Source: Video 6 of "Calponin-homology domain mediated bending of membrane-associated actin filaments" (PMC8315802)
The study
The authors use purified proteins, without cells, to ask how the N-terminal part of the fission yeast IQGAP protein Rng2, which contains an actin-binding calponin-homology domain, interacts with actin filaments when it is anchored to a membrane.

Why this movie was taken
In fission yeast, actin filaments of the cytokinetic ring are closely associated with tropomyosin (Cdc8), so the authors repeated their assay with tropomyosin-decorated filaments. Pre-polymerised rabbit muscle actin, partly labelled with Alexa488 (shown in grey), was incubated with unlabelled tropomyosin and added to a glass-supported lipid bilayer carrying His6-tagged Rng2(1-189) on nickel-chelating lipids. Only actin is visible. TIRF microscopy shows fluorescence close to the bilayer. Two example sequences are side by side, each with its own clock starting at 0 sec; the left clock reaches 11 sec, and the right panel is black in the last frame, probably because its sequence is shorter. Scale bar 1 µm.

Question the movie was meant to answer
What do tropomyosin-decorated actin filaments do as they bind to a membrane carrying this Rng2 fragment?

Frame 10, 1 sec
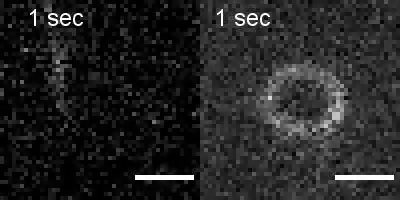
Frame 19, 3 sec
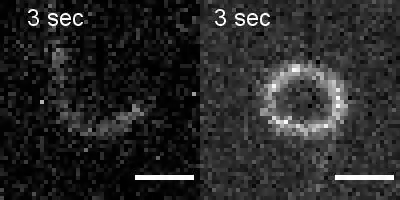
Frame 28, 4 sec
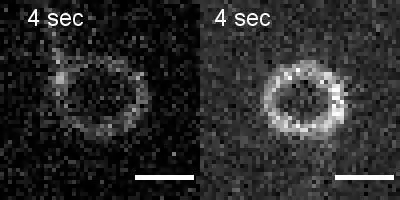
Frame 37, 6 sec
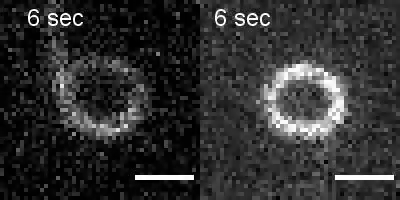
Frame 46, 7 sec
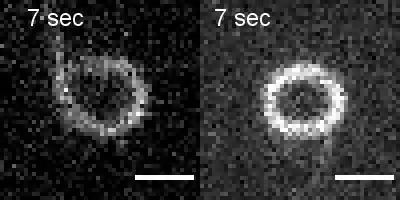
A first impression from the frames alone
Both decorated filaments curl anticlockwise from the tail. Seen in frames: the first filament turns anticlockwise in its hook, second layer and third layer. The second ring's tail joins its side tangentially, which gives the same sense. Inference: Rng2 may bend actin according to filament polarity, and tropomyosin does not cancel that bias. By chance two rings would agree half the time, and neither filament end is marked here, so this is only a lead.

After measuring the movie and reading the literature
Two actin rings both run anticlockwise from tail
Both of the two tropomyosin-coated actin filaments in this movie coil anticlockwise when followed in from their loose tail, but a tail can be either end of a filament, so this cannot show that coated actin keeps the fixed bending direction the authors measured on bare actin.

The deciding test comes first: it cannot be run. No filament end is labelled on tropomyosin-decorated actin in this movie or in the figures viewed, so nothing here tests whether tropomyosin keeps the bending bias.

What is seen. In 2 of 2 rings the filament runs anticlockwise, as displayed, when followed from tail into ring. On the left this is a measured event: the bound region advances down the left side, across the bottom and up the right between frames 12 and 24, and a second layer retraces it between frames 31 and about 45. A third layer begins likewise at about frame 50-52, but only a short arc is measurable. On the right no front could be resolved. Its sense rests on a faint tail tangent to the right-hand side, which is not detected close to the ring and might be a separate filament. The method can see the opposite sense: on bare actin in Video 2 it returns a clockwise front.

What it means. The first reader proposed that Rng2 bends actin by polarity and that tropomyosin does not cancel this. The first half is the paper's own conclusion: with capping protein marking the plus end, 14 of 14 bare filaments bend anticlockwise from it, and 3 of 3 in Videos 3 and 4 agree by eye. The second half cannot be read here. A curve that is anticlockwise from one end is clockwise from the other, and a tail may be either end. In Video 2 one bare filament is laid down clockwise from its first-landed end, yet traces anticlockwise from its late tail. Two agreeing tails are therefore a coin toss.

The paper's tropomyosin still makes the same point. Of 4 tailed rings I could trace, 2 run clockwise and 2 anticlockwise, one crossed by neighbours. This speaks against any rule that decorated rings always run anticlockwise from the tail. It neither supports nor refutes polarity-set bending, since random curling would also give a mixture.

Rivals. Random curling under tropomyosin is not excluded. It seems less likely because decoration leaves curvature unchanged and raises ring number, but that is indirect. Flow direction cannot be assessed from two separate crops.

Status. The source reports handedness for bare actin and repeated inward rounds for tropomyosin (Fig 3-supp 4A), but no handedness with tropomyosin. A 2023 review repeats the bare-actin result. My searches returned no study marking ends of tropomyosin-decorated filaments in this assay. What is left is an untested question with an unsurprising likely answer, so interest is low.

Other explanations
1) No handed bias under tropomyosin (each filament curls either way). For: two rings agree half the time by chance; 2 of 4 tailed rings in the tropomyosin still run each way. Against: tropomyosin leaves curvature unchanged and raises ring frequency, and bare actin is 14/14 one-handed; this is indirect. About 0.15. 
2) Flow or landing direction sets the sense. For: filaments bend as they land. Against: tails lie on opposite sides in the two panels (upper left, lower right). The panels are separate crops, so flow is unknown and this test cannot be run. About 0.05. 
3) The tail is systematically the plus end. For: fits both rings here and Video 2's tail. Against: clockwise-from-tail rings in Fig 3-supp 3B (2 of 4), unless bending there is not polarity-set. About 0.1 as a strict rule; compatible with the best explanation. 
4) The right tail is a separate filament touching the ring. For: faint, present before the ring closes, and not detected at 12 px from the ring. Against: tangency and persistence. About 0.2; it would cut the count to 1 of 1. 
5) Image mirroring changes the absolute label. Not testable; the Methods passages read do not state the image orientation.

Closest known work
Nearest, opened: PMC8315802 (the source). Same assay, protein and handed bending with polarity marked on undecorated actin (14/14); differs only in that no plus-end marker was used with tropomyosin. What is left as new: nothing established; only an untested question, whether the bias persists with tropomyosin. Opened at passages: PMC10111394 (2023 review), repeats that curly bends filaments consistently anticlockwise; the passages returned report no tropomyosin handedness. Seen as abstract openings only, not opened: PMC9610768 (Rng2CHD shortens the actin helical pitch; possible mechanism, not bending sense); PMC12867714 (myosin XI drives clockwise actin movement; a motor); PMC8319318 (anillin constricts rings of actin bundles).

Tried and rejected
Went against or failed: no landing front on the right ring and inconsistent lag shifts there (+155, +160, -80 deg); left lag peak weak (1.8 SD); right tail undetected at 12 px from the ring; third left layer measurable only as a short arc, with out-of-order points beyond 245 deg; 2 of 4 traceable tailed rings in the tropomyosin still clockwise; Video 2 lands clockwise. First Video 2 fit failed on an index error and was rerun. Fig 3-supp 3A too crowded to score; overlapping loops in Fig 3-supp 3B left out, so the 2:2 count is small, by eye and not blinded. The reader's refutation (a mixture of senses) was rejected as a test: without an end marker, both polarity-set and random bending predict a mixture.

